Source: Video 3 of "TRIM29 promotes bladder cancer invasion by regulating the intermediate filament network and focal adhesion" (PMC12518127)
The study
The authors use human invasive bladder cancer cell lines, with TRIM29 intact or knocked out by CRISPR-Cas9, to ask what the protein TRIM29 does in cell migration and invasion, and whether it affects the intermediate filament protein keratin 14 (K14).

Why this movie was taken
It is one of the TRIM29 wild-type recordings, to be compared with knockout recordings. The line is probably UM-UC14 (UM-UC5 is the other possibility; the caption does not say). Cells express K14 fused to mCherry (red), the only channel shown; brightness varies between cells. They were grown on collagen-coated cover glass inside a culture insert, which was removed to leave a cell-free area, here the upper part of the first frame. Confocal, 63x oil objective, single panel. The printed clock runs from 0000 to 23:45, read as hours:minutes, about 15 min per frame over 96 frames; the methods state 3-min intervals, so the interval is not certain. Scale bar 50 µm.

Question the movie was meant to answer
How is K14 arranged in these cells, and what do cell shape and movement look like, after the insert is removed?

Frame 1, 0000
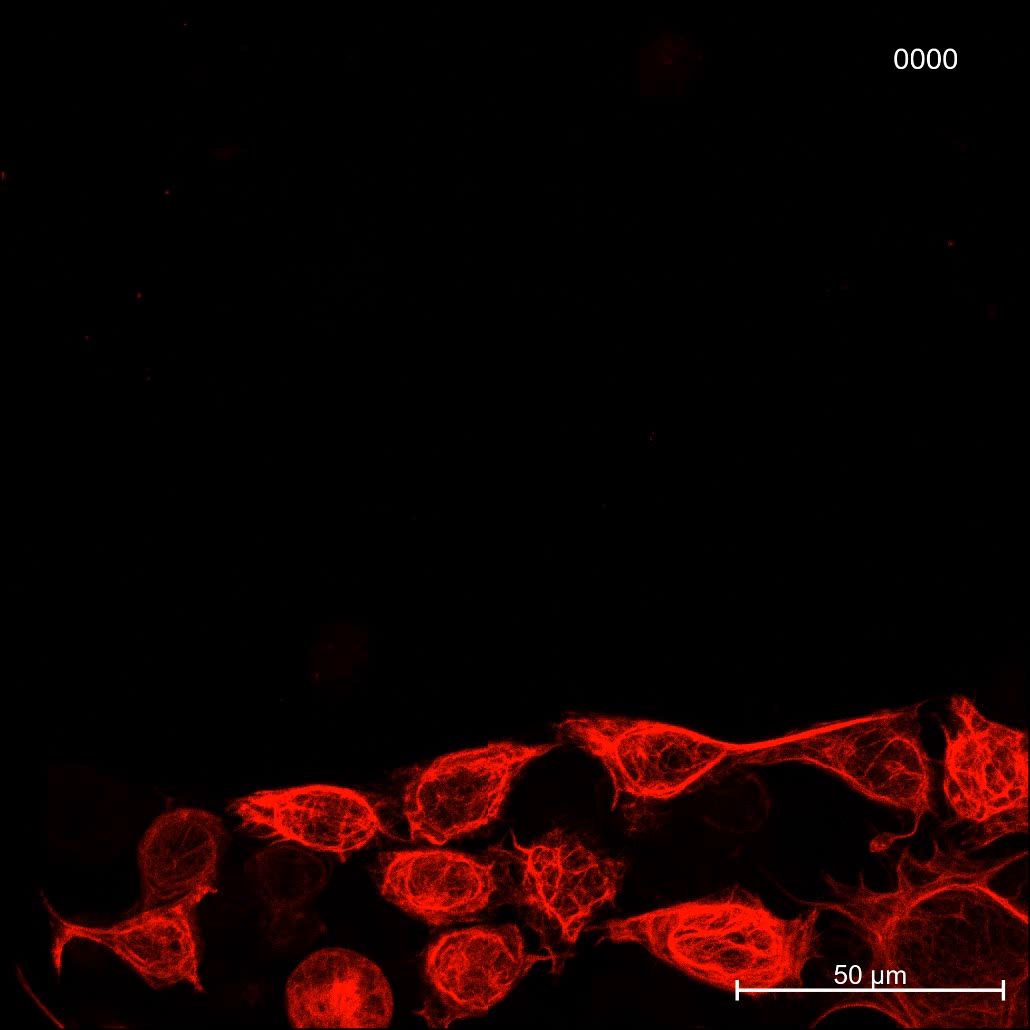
These are invasive bladder cancer cells at the edge of a sheet, newly facing open collagen. Each cell's shape and strength depend partly on keratin filaments. In other epithelia, K14 pairs with a type II keratin, usually K5, and the filaments bundle into a network around the nucleus that can anchor to neighbours at desmosomes and to the matrix at hemidesmosomes. Actin drives the protrusion, while keratin carries load and can be remodelled as cells move. With TRIM29 intact, this recording sets the baseline for asking whether its loss changes K14 and migration.

At the start, K14-mCherry is assembled into filaments in most cells, forming basket-like cages around dark, oval nuclear regions, with finer strands reaching the periphery. The front-row cells are stretched along the margin rather than pointing into the gap, and a thick K14 bundle follows the free edge between two of them. That suggests tension along the border, probably left from the insert wall. Deeper cells are rounder or spiky, their filaments converging on points that may be adhesions. One round cell has a more diffuse signal, perhaps because it is loosely attached or dividing. Dim cells, and perhaps some dark spaces between cells, reflect low reporter expression, so K14 alone cannot outline every cell or its thin lamellipodia.

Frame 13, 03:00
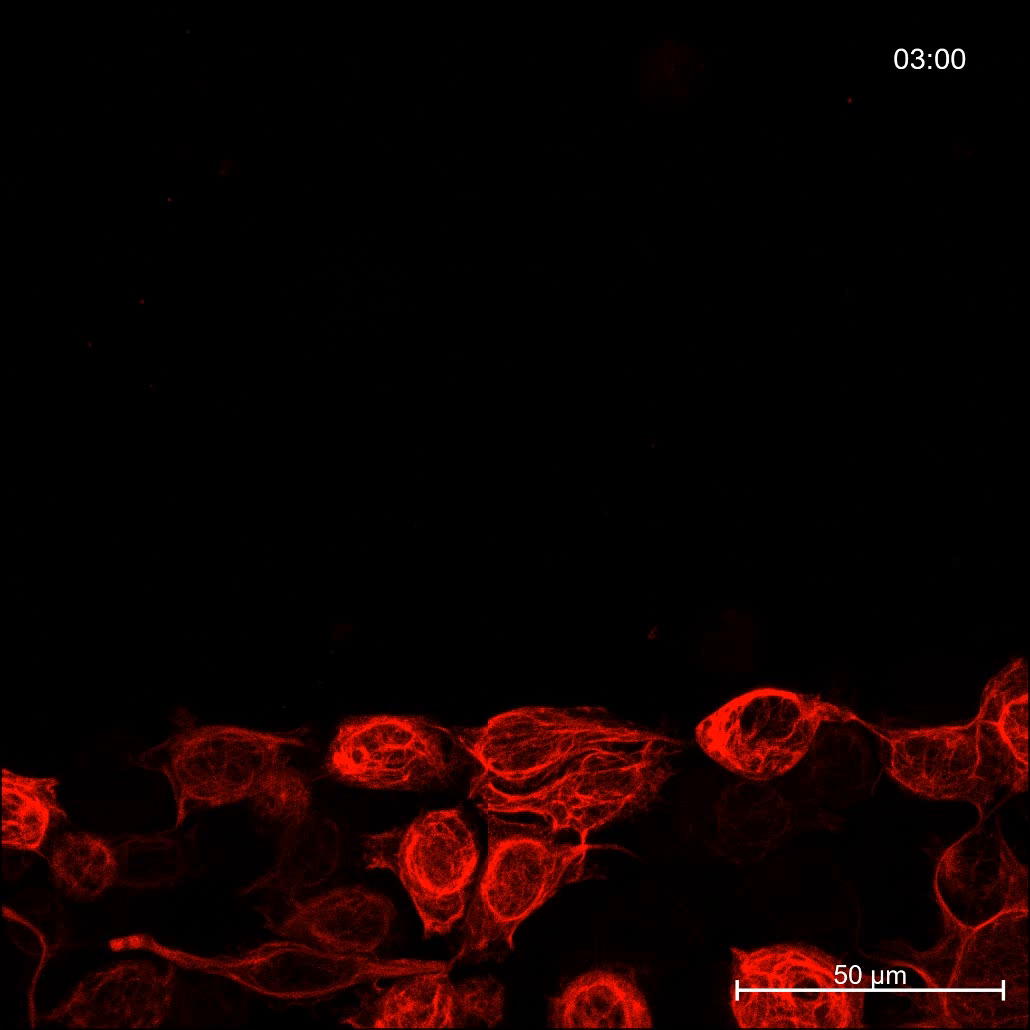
The edge is advancing slowly as a loose group, with cells changing neighbours as they go. Front cells moved between almost nothing and about 15 µm into the gap in three hours, and several slid 10 to 25 µm along the margin. K14 stays filamentous in most cells, so the network is being reshaped rather than taken apart. The spiky second-row cell shows this: its coarse mesh draws out toward the margin by 01:30, then spreads into long strands alongside the front cell by 03:00, probably pulled by actin-driven crawling.

The front cell that shared the thick edge bundle stays stretched at first, packs dense K14 into one end from about 02:00, and rounds up by 03:00 as that end withdraws. A gap opens there, and only a thin, bent link remains on its other side. It may be entering mitosis; release of edge tension or a collapsing lamella would look similar at this stage.

The diffuse round cell of the first frame is replaced by 00:29 by a smaller, much dimmer round cell with fine cortical K14, and a second small one appears beside it soon after. That would fit a division, though a focus change could also dim it. Lamellipodia remain invisible with K14 alone.

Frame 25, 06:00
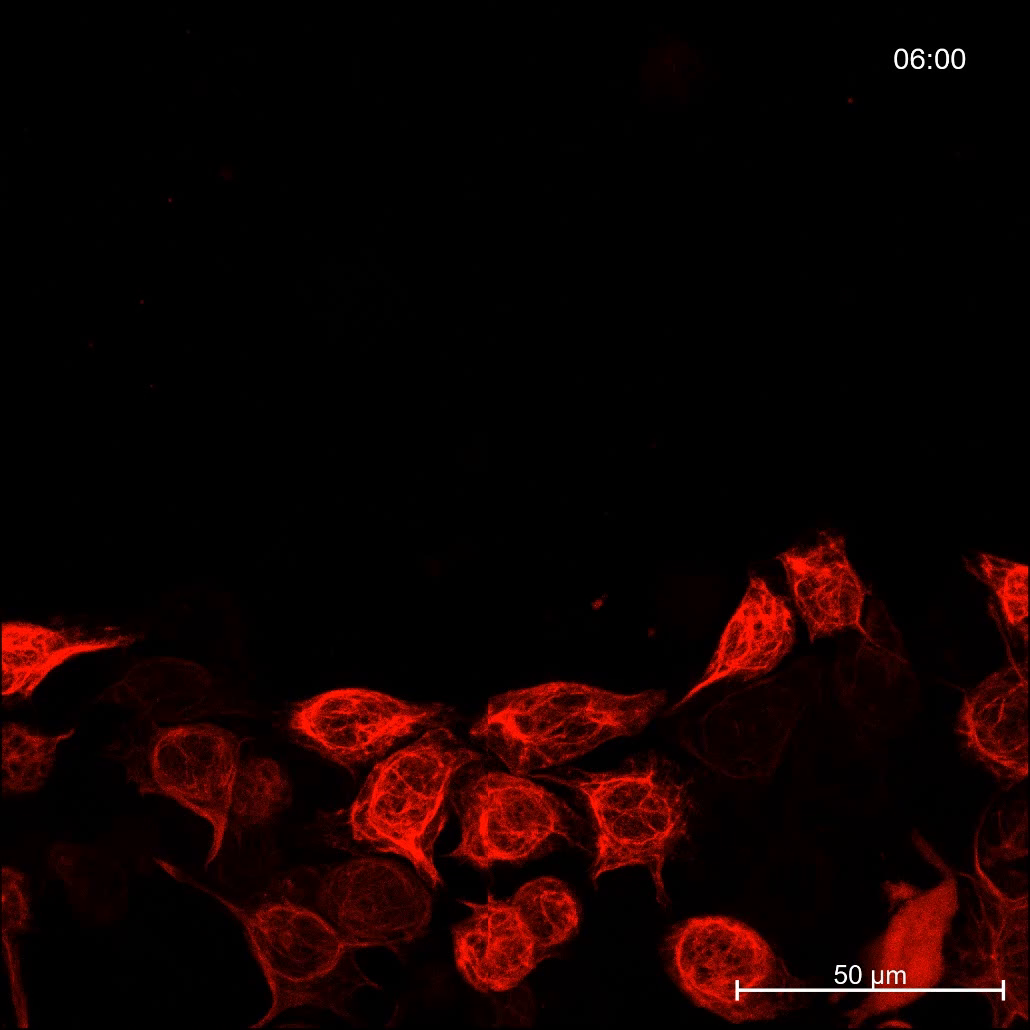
The front cell that had rounded up was dividing, and its two daughters now lead this part of the edge. It is two-lobed at 03:15 and two smaller round cells by 03:30. K14 remains visibly filamentous in the cell before and during cleavage and in both daughters, so the network was probably shared out rather than fully dissolved.

The daughters stay nearly in place until about 04:00, then respread within roughly an hour of dividing, fanning fine K14 ahead of them, and crawl some 15 to 20 µm into the gap, while the central front cells gain only about 5 µm. A K14-rich strand joins the trailing daughter to a second-row cell from about 04:00 and parts by 05:30. That cell shortens and becomes spiky, while the daughter keeps a tapered tail, suggesting a stretched contact or adhesion giving way.

Farther back, a diffusely labelled cell without resolvable filaments appears at 06:00, near where a filamentous cell had been. It may be that cell losing its network, perhaps through stress or death, or a newcomer.

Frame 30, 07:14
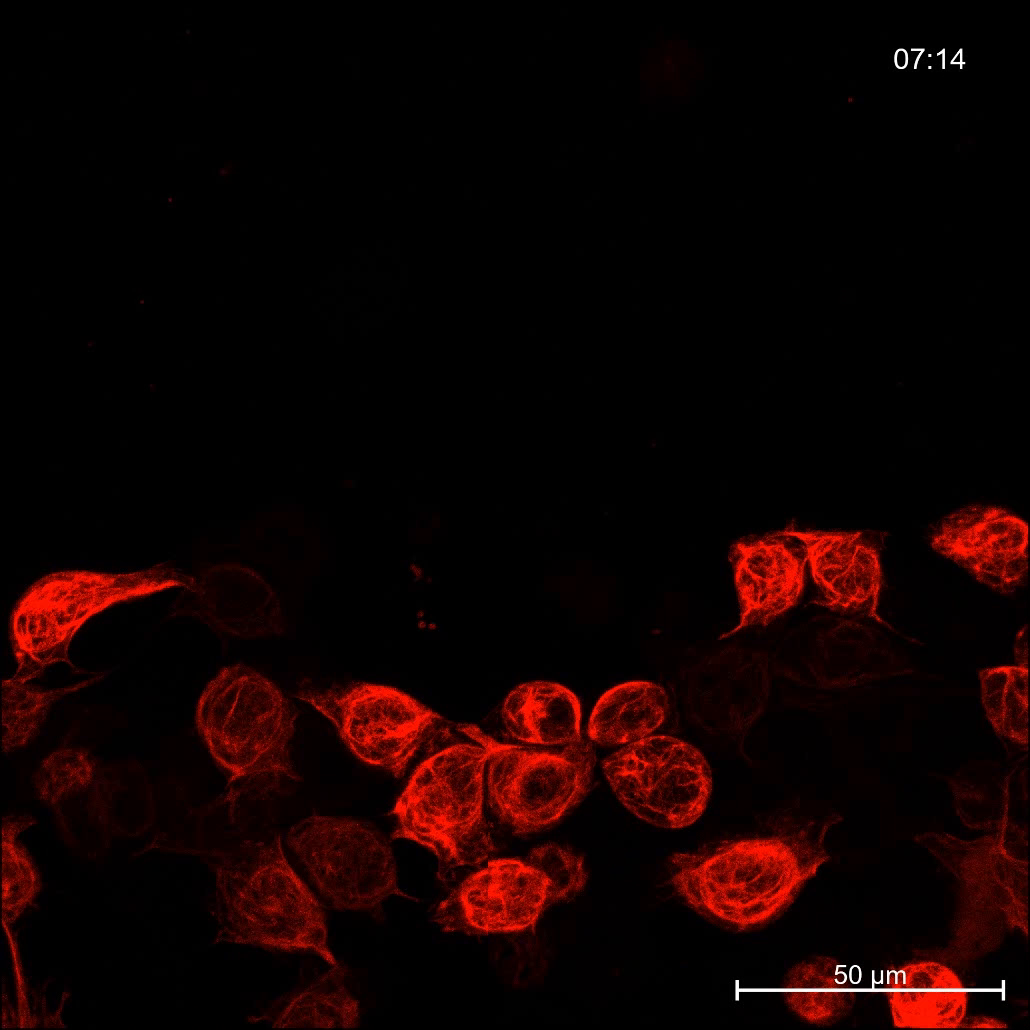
A second front cell divides, so the edge is expanding by proliferation as well as crawling. Still spread at 06:00, the central cell is round by 06:15 and two daughters by 06:30. That is brisk for a human mitosis and would be implausibly fast at 3-min frames, so it favours the printed clock. K14 remains filamentous throughout, lining the daughters' cortex and crossing one as a thick band. The network was evidently repositioned and partitioned, though some subunit exchange would be invisible here. Neither daughter has respread by 07:14.

Beside them, the spiky second-row cell withdraws its processes and becomes a smooth oval between 07:00 and 07:14, possibly entering mitosis; simple detachment would look similar.

The earlier trailing daughter gains about 10 µm, shortens its tail and draws level with its slower sister, and K14 strands now run along their shared front. The diffuse cell fades from 06:45 into a broad haze, perhaps by leaking its contents, flattening or leaving focus.

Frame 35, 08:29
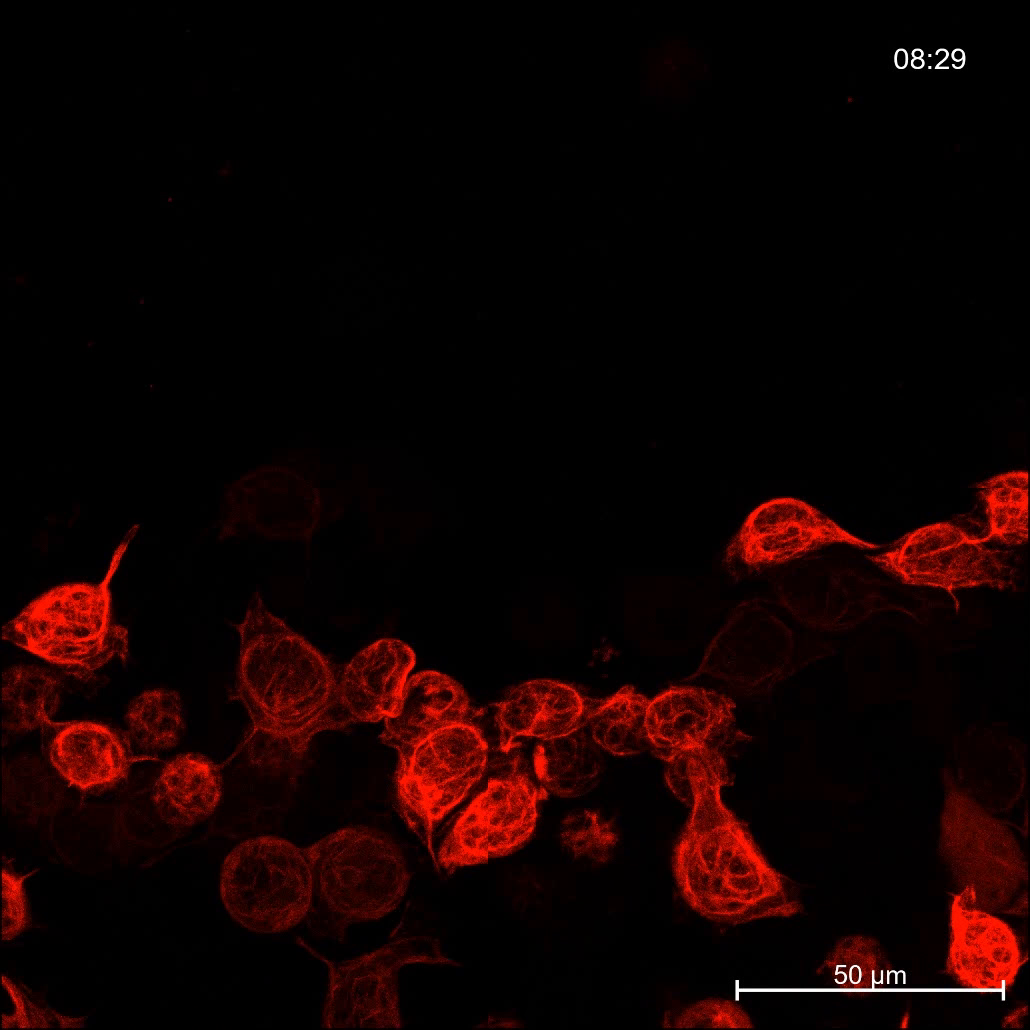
Division now dominates this stretch of the margin. The smooth second-row cell becomes two daughters between 07:29 and 07:45, so its rounding was mitotic; one daughter wedges between the earlier pair. Behind that pair, another second-row cell loses its distinct cage and becomes a sphere by 07:29, then is replaced at 08:14 by a smaller round cell beside a dim patch, probably its sister; by 08:29 a thick K14 bar lines the side between them. A front cell nearby rounds by 08:14 and becomes two small cells at 08:29. K14 filaments remain visible in each, again suggesting inheritance of a remodelled network. Two deeper neighbours are also round by 08:29, possibly entering mitosis.

The first pair of daughters separates, one sliding nearly 20 µm along the margin while a K14-rich strand stretches between them, probably a persistent contact under tension. A spread cell below extends a broad, filament-filled arm to a new daughter, so keratin enters thick processes. A weakly labelled cell advances almost 20 µm into the gap, while much of the centre barely advances.

The diffuse cell has regained a clear outline without filaments, making leakage less likely than flattening or a focus change.

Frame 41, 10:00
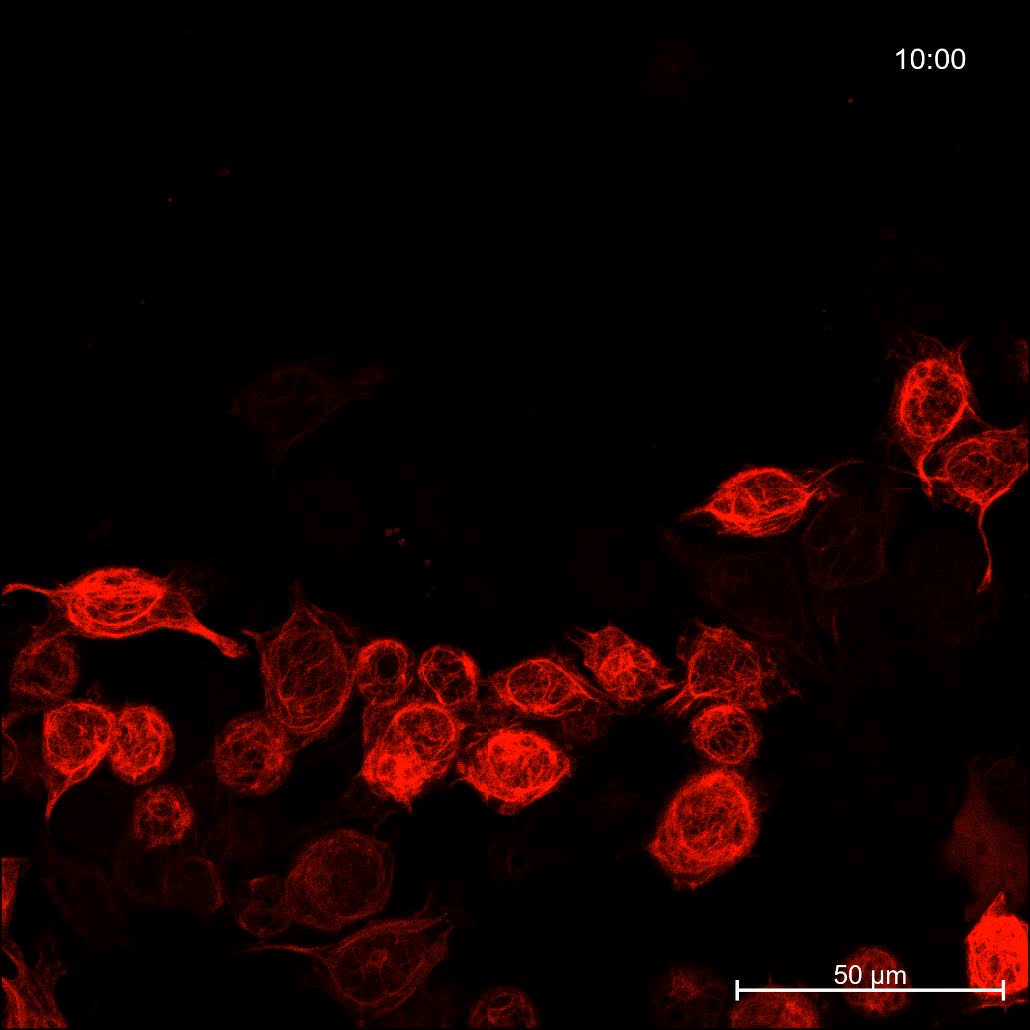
The margin shifts from dividing to respreading and crawling, and the ends of the front outpace the centre. Central daughters regain spread, spiky shapes at different times. The one born at 07:45 that had wedged into the front row sprouts K14 spikes by about 09:14, and one of the 06:30 pair is splayed toward the gap by 10:00, while its sister becomes an oval with short points. The cage is probably drawn outward as new adhesions form. The other 07:45 daughter and the newest front pair stay round, so recovery can be under two hours or much longer.

At one end, two leading cells move about 20 to 25 µm, one leaving a long K14-rich tail. The strand to their slower neighbour thins and is no longer clearly continuous by 10:00, probably because the contact yielded. The weakly labelled leader also gains about 20 µm, so high K14 reporter signal does not mark the fast cells.

The arm-bearing cell retracts its arm by 09:14 and compacts with its mesh intact; contraction or early mitotic rounding would fit. Of the two round deeper cells, one keeps its nuclear cage and stays single, so its rounding did not lead to division here; the other is two profiles by 08:44, probably daughters.

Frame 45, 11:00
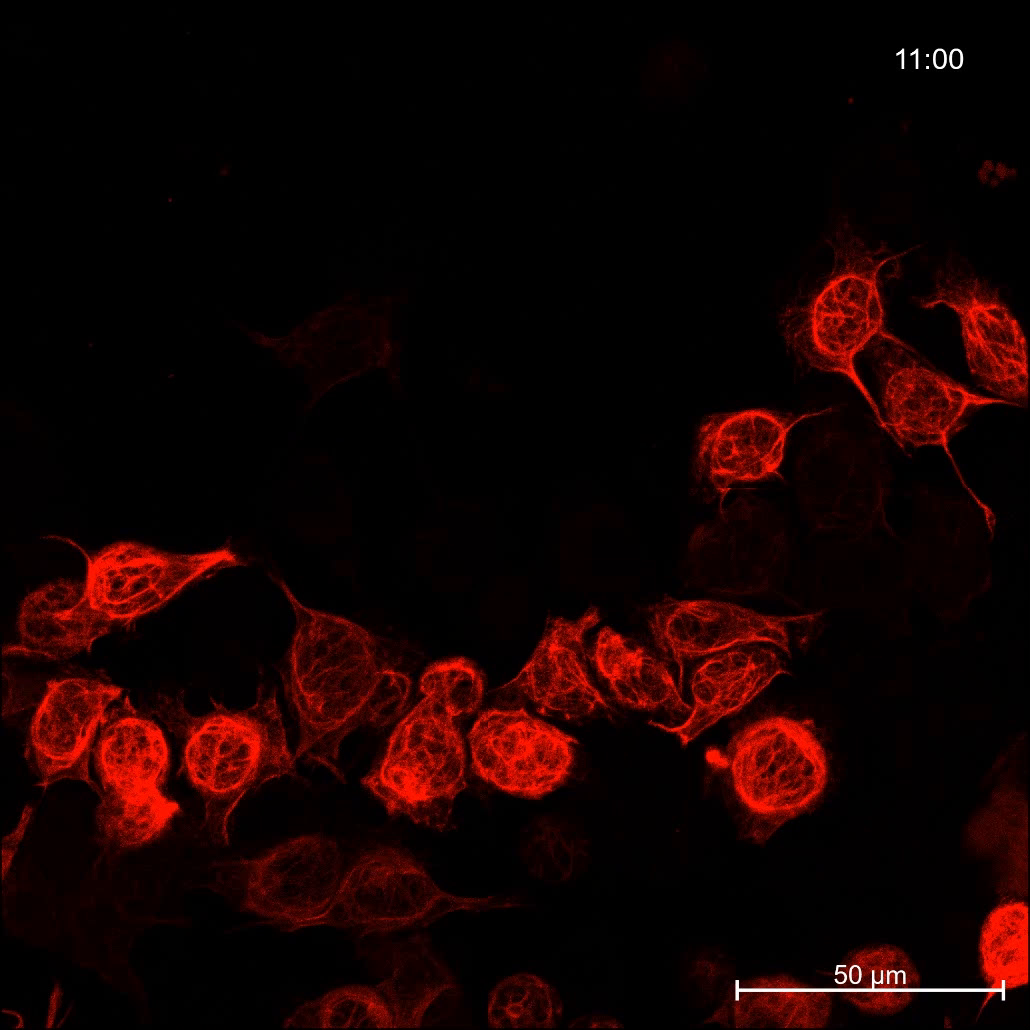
Respreading and directed crawling now dominate, with K14 drawn into the new cell shapes while its perinuclear cages persist. The round daughter behind the central margin, born at 07:45, flattens by 10:29 and becomes a spindle beside its front neighbour by 11:00, with strands running along their shared border. Once begun, its spreading takes under an hour, so its recovery of more than two hours was mostly waiting. The newest front pair still has not respread. A single deeper round cell splays fine K14 skirts at 11:00 without dividing.

At the advancing end, the leader gains about 20 µm, its follower about 15 µm. Fine K14 fans forward while thick bundles trail, consistent with actin-driven protrusion ahead and tension on rear adhesions.

The former arm-bearing cell becomes nearly circular, with a dense cortical rim, yet shifts roughly 18 µm obliquely, about 11 µm of it toward the gap. It may be entering mitosis, but filaments still encircle a dark nuclear region and it has not divided.

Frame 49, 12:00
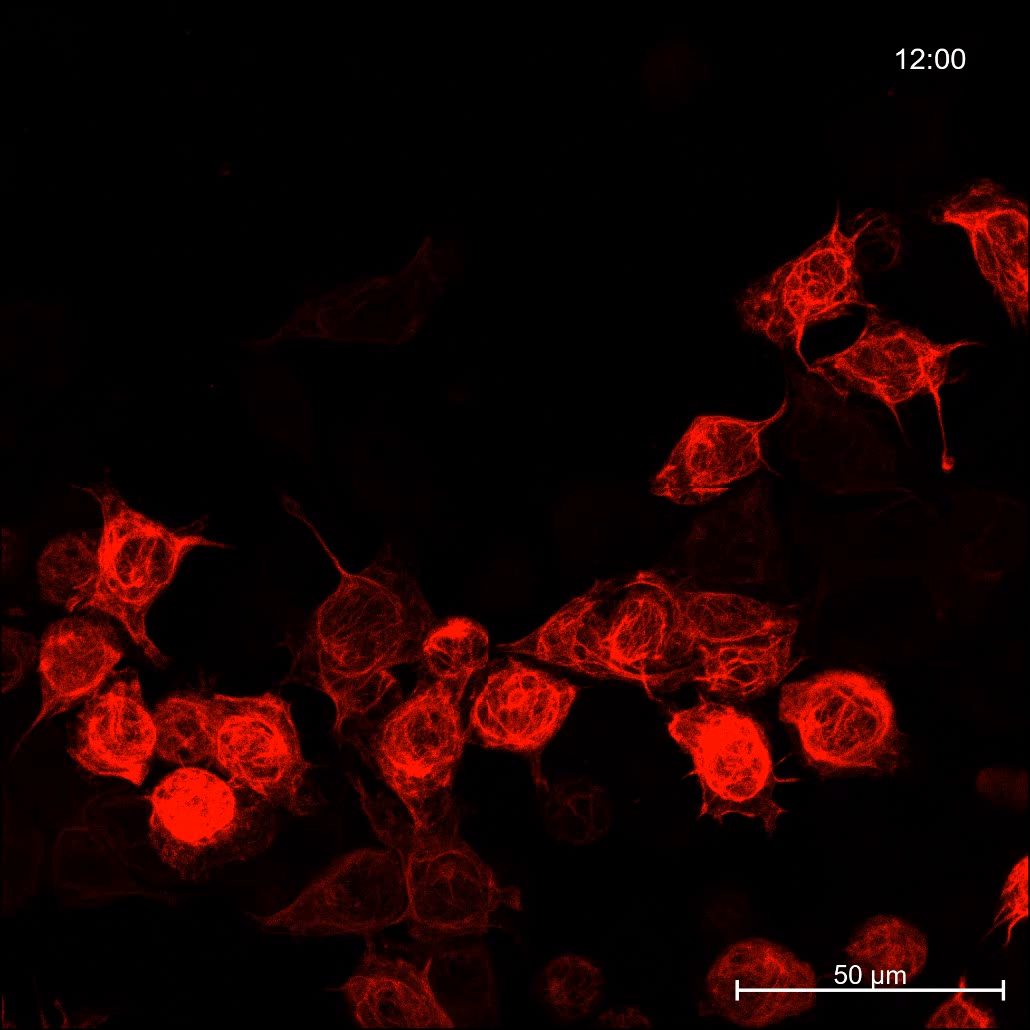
The cells are still crawling and respreading, and neighbours now overlap as the central margin closes up. By 11:44 one front cell has swept an arc of K14 behind the more compact cell beside it, while the cell on its other side reaches across its front. By 12:00 their networks superimpose and the cluster has advanced about 8 µm, probably as processes slide over or under neighbours.

The circular cell makes mitotic entry less likely: its cage and dark nuclear region persist, it shifts about 15 µm, and by 12:00 it is losing its roundness. A small K14-dense cell grows beside it from the 11:00 knob, then spreads a spiky skirt. The larger cell does not shrink, and a second K14-dense cell brightens in the same way among the clustered cells of the opposite flank by 11:30. Emergence from beneath therefore fits better than division, though unequal division remains possible.

At the advancing end, the follower's long tail shortens as its body moves about 10 µm, suggesting its rear adhesion slid or yielded. The outermost cell gains about 20 µm, with K14 fanned forward.

